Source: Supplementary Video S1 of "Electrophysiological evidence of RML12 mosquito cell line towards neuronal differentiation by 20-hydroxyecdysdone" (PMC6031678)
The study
The authors grow RML12, a continuous cell line derived from Aedes albopictus larvae, with or without the insect moulting hormone 20-hydroxyecdysone (20HE). They ask whether the hormone changes cell shape, number and movement, and whether treated cells have neuron-like electrical activity, recorded on microelectrode arrays.

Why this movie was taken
It is the untreated control of three time-lapse movies; the others show RML12 cells in serum-free medium with 20HE, and Aedes aegypti primary neurons. Here RML12 cells are in a well with regular L15 medium (10% foetal calf serum), without 20HE. Single panel, greyscale transmitted-light images, no fluorescent marker described; the circular bright field is surrounded by black. Filming began 24 hours after seeding. The methods give one picture per minute for about 3 days, but this file has only 100 frames, so its frame interval and total duration are uncertain. No clock or scale bar is visible.

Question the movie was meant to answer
How do untreated RML12 cells behave over time in culture, in shape, number and movement?

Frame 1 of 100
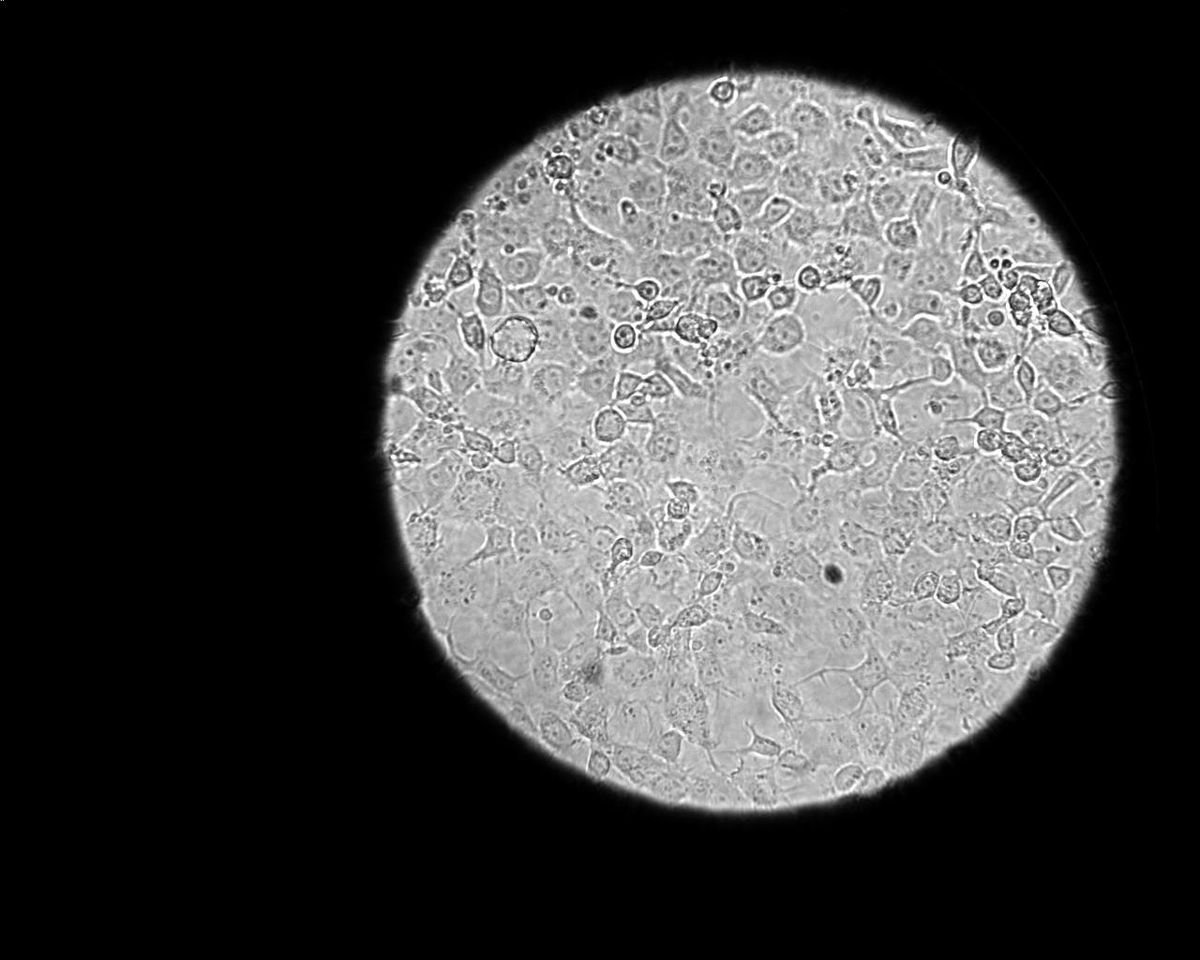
RML12 is a continuous line of *Aedes albopictus* larval cells, which attach to the dish, spread through their actin cytoskeleton and adhesions, and divide while serum supplies nutrients and growth factors. In other insect lines, 20HE binds the ecdysone receptor with its partner Ultraspiracle, switches on moulting genes, and often slows division and drives process outgrowth. This well has no added hormone, so it should show how much shape change, proliferation and movement the cells produce on their own. The treated well is also described as serum-free, so hormone may not be the only difference between the two.

One day after seeding, the cells have attached and formed a dense but incomplete layer of mixed shapes. Many are flat and polygonal, spread thin enough that nuclei and nucleoli show without stain. Spindle-shaped and star-shaped cells already extend thin processes, some bordering cell-free gaps, so processes alone cannot be taken as a hormone effect. Compact, refractile round cells sit singly or in clusters; they could be dividing, weakly attached or dying, and one frame cannot separate these. Granules and small vesicles between cells probably include remains of dead cells. The gaps leave room for migration or growth, but neither can be judged yet.

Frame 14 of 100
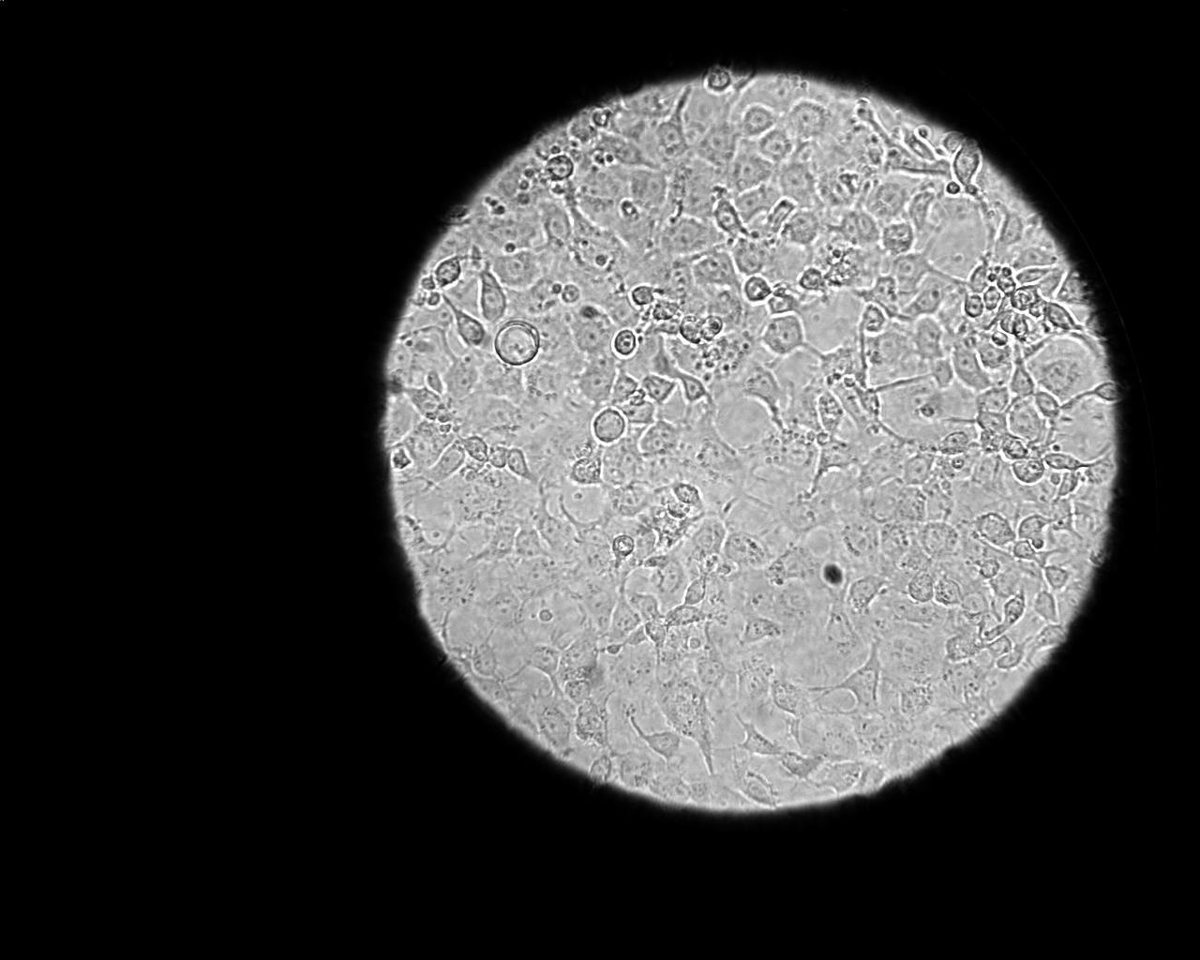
The untreated cells are remodelling their contacts and shapes more than they are travelling. Most keep their neighbours, while individual cells elongate, shift a short way or pull in their edges, probably through local actin protrusion, adhesion turnover and actomyosin tension. A triangular cell beside the upper central clearing moves down its border and ends up with a long, thin process, and the spindle cell near the upper right edge joins a strand along a newly rounded pale area. A nearby round cell becomes angular, consistent with pulling by new attachments.

One correction: some pale areas I might have counted as cell-free gaps are very thinly spread cells, since at least two enclose a nucleus; others may be true gaps.

The refractile cluster on the right reshuffles and stays compact, and another round cell, on the left, remains round throughout. Its unbroken rounding leaves mitosis, weak attachment and stress all open: in cultured Drosophila cells the nuclear envelope breaks down about 36 minutes before chromosomes separate (PMC1894651), and the interval between these frames is unknown. I see no clear division, and no obvious net growth.

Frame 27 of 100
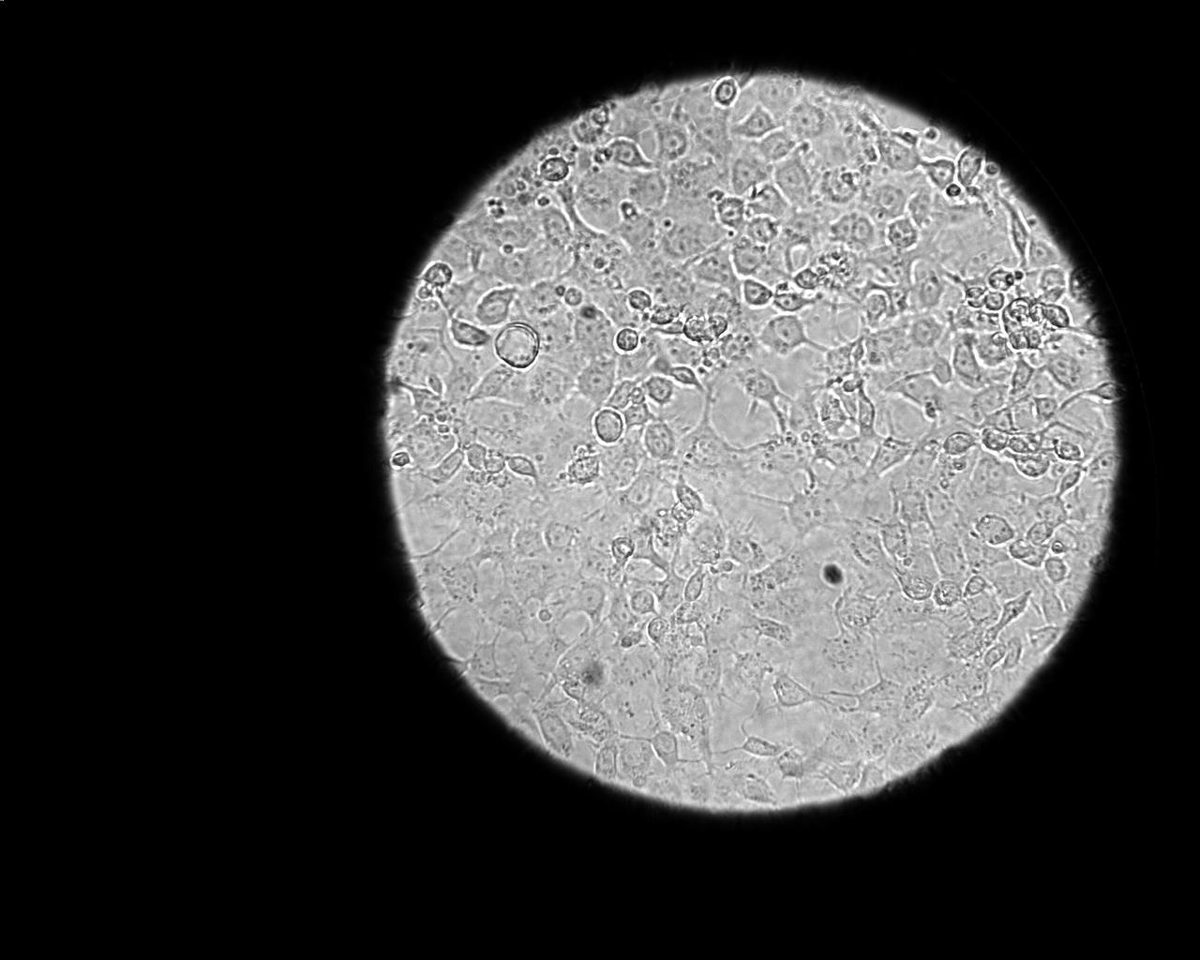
The untreated cells keep exchanging spread and contracted shapes, so the layer is reorganised without becoming obviously denser. On the right, the broad, thin cell with a visible nucleus stays spread at first, then its pale area shrinks, leaving an angular, darker body with short processes. The large rounded pale cell next to the refractile cluster also narrows. Probably their adhesions release and actomyosin draws the edges in, though neighbours may also be sliding over the margins.

Near the upper right edge, the strand along the pale area thickens into a spindle-shaped cell, which shifts outward along that border. Below the central clearing, a star-shaped cell now shows long, fine processes; these form without added hormone, but shape alone does not make them neuronal.

The refractile cells on the right pack into a tighter ball, suggesting that they hold each other more strongly than the dish. Two large round bodies on the left remain round and undivided. One is a smooth-edged cell that could still be waiting in mitosis; the larger has a thick rim and a few internal granules, and I cannot say whether it is a living cell. Toward the lower right, a granular cell that was spread and irregular draws in its edges and becomes more compact and smooth-edged, either preparing to divide or losing its grip. I still see no clear division.

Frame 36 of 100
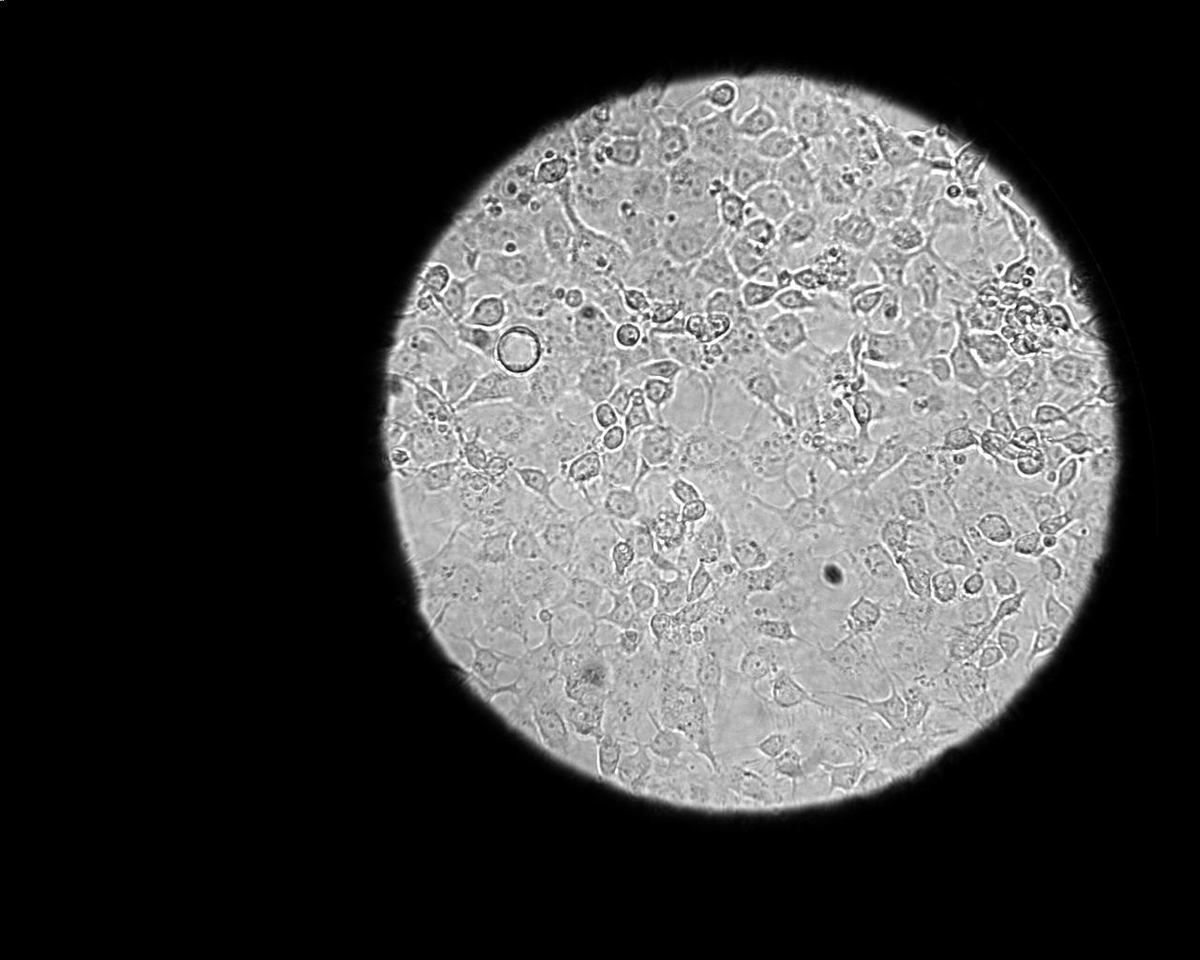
The untreated culture now shows its first convincing division. Left of the central clearing, the smooth, large round cell elongates soon after the interval begins, narrows at its middle and becomes two smaller, touching round cells within about five frames, as expected when a mitotic cell is pinched in two by its actomyosin ring. Its long rounding was therefore part of mitosis. In cultured Drosophila cells the furrow closes about 13 to 14 minutes after chromosome separation begins (PMC1894651), so each step here is probably one to a few minutes.

The larger round structure farther left loses the granules from its interior and becomes smooth and empty, more like a fluid-filled vesicle, a swollen dead cell or a droplet than a cell about to divide. Below the clearing, a round cell that already lay against a spindle-shaped cell becomes sharper in outline beside it, so this close pair comes from neighbours and not from a division.

Right of the clearing, a cell on the strand contracts into a dense, narrow body while its granular neighbour loses its clear outline, perhaps through retraction or degeneration. The refractile cluster at the right loosens into a broader group, so its tight packing was reversible. Most other cells keep their neighbours, and any gain in number is still small.

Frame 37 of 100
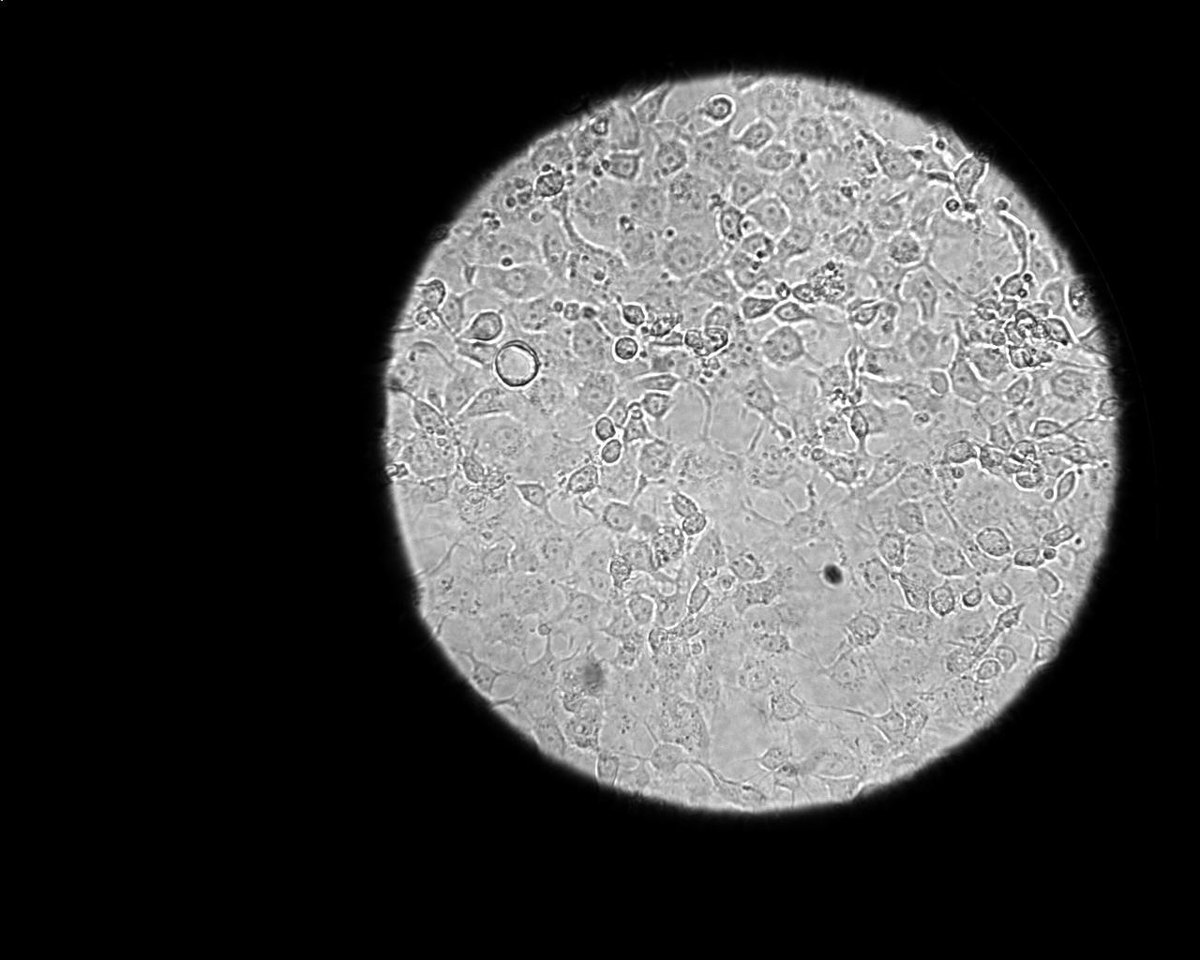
The untreated cells barely change over this single step. Almost every cell is displaced by the same small amount in the same direction while keeping its neighbours and shape, and dark spots that belong to the optics stay put. The dish or stage therefore moved, and this is not collective migration; cell movement from here on has to be judged against neighbours. Once the shared displacement is removed, the cells have changed about as much as in any other single step, so there is no sign that filming paused here.

The two small cells left of the central clearing remain a rounded, touching pair, which supports the division reading. They have not yet respread, so the daughters have probably not rebuilt their adhesions. Below the clearing, the spindle-shaped cell and its round neighbour also stay in contact without changing. Cells in the refractile cluster at the right make only small rearrangements and stay together, and the large vesicle-like structure farther left keeps its smooth, empty interior.

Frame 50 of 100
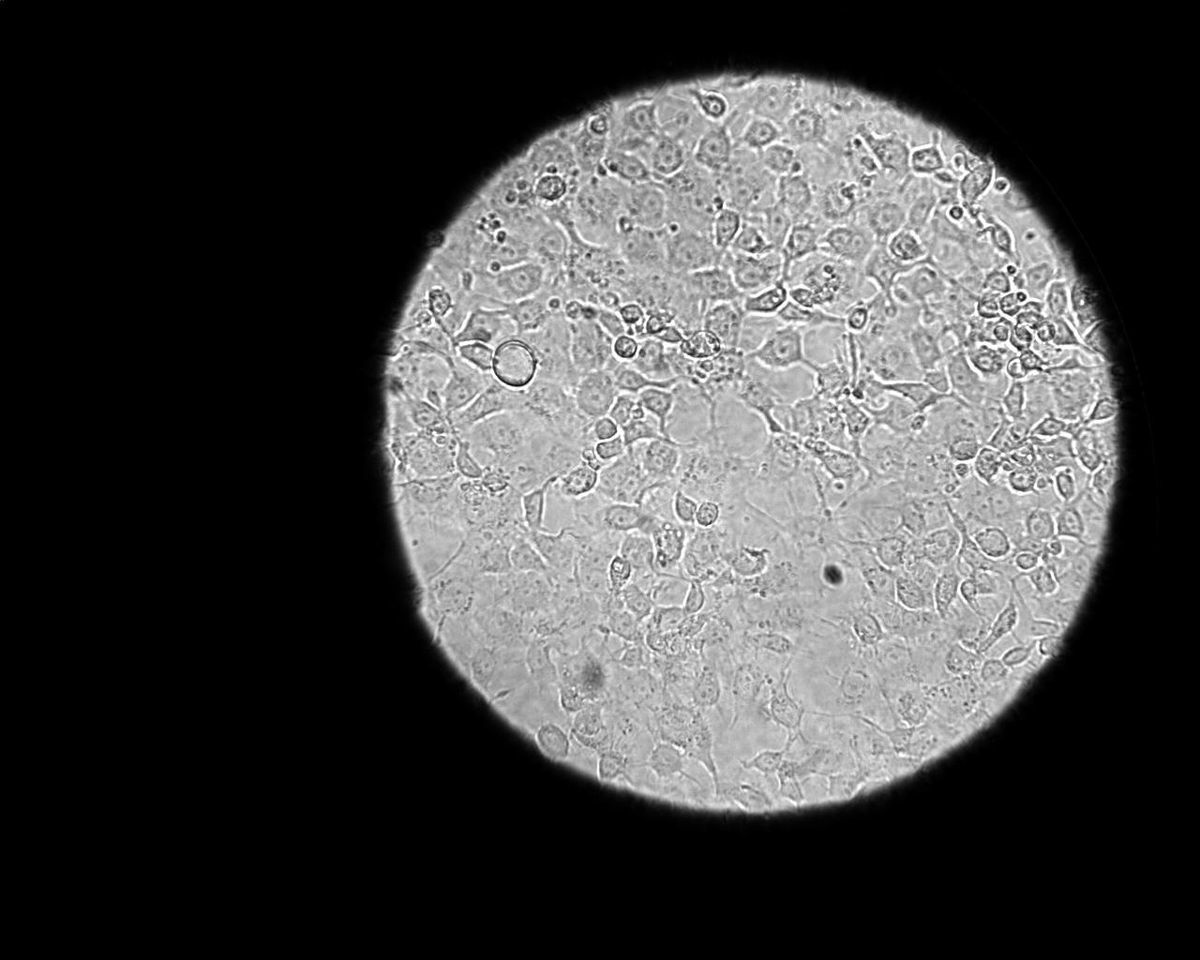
The untreated cells continue to pull on one another and change shape while mostly staying among the same neighbours. Right of the central clearing, an angular cell gradually contracts into a small, compact body that keeps a thin process toward a neighbour on its left. Below it, a slender body that already lay in the strand stretches into a straight rod reaching down to a granular knot; it may be part of this cell's arm or a thin neighbour. The straightness of both suggests tension between adhesions, probably carried by actin and microtubules. Like the earlier processes, they form without added hormone and do not show neuronal identity.

The refractile cluster at the right opens further into distinguishable round cells, so its cohesion keeps changing. Beside the large empty vesicle, a rounded cell becomes angular late in the interval, consistent with renewed spreading.

Of the divided pair left of the clearing, one cell becomes more angular while the other stays round, perhaps the first sign of reattachment. The spindle cell and round neighbour below the clearing separate slightly. Toward the lower right, a large granular cell stays round and smooth-edged, so it is a candidate for division. I see no further clear division or obvious increase in density.

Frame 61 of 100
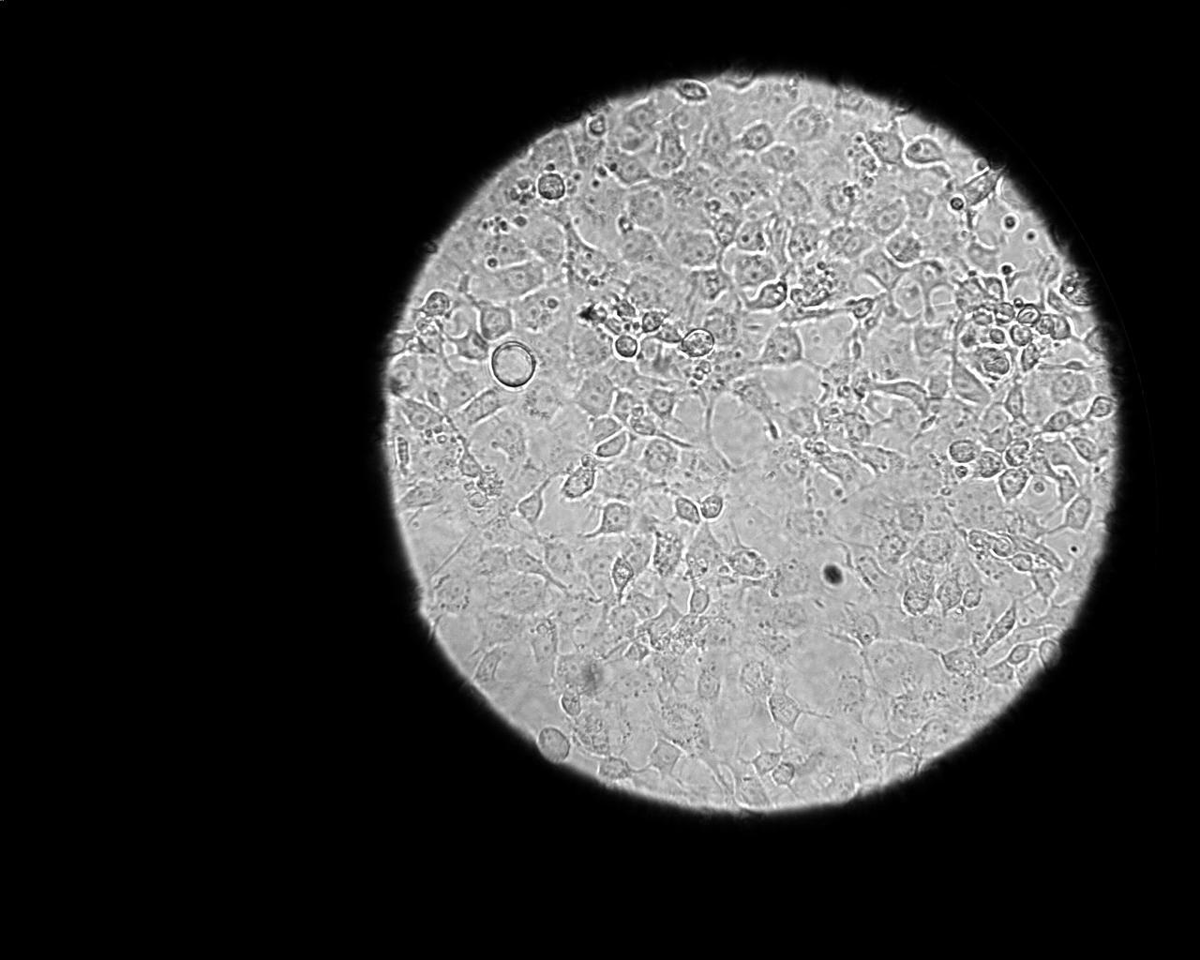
A second untreated cell is now dividing, toward the lower right. The large granular cell that had been round elongates through the middle of the interval, then narrows at its waist, and by the end two bodies lie in line, still closely joined, as cytokinesis would produce. Two smaller cells beside them complete an aligned chain.

Elsewhere, attachments are withdrawn and rebuilt. Right of the central clearing, the straight rod below the compact cell gathers into a short, spindle-shaped bead as its lower tether fades, while the leftward process persists. Probably the lower adhesion failed and the cytoskeleton shortened that arm; such transience argues against stable neurite growth. The strand bordering the upper-right pale area also withdraws, leaving a wider opening.

Both daughters left of the clearing are now flattened or elongated, still side by side, which strengthens the reading of division followed by reattachment. The refractile cluster remains together, while a cell along its left margin lengthens into a wedge. Left of the clearing, several small cells extend arms that meet near one of the dark optical spots; the darkness there is not a sign of a dying cell. Two divisions do not yet make the layer obviously denser.

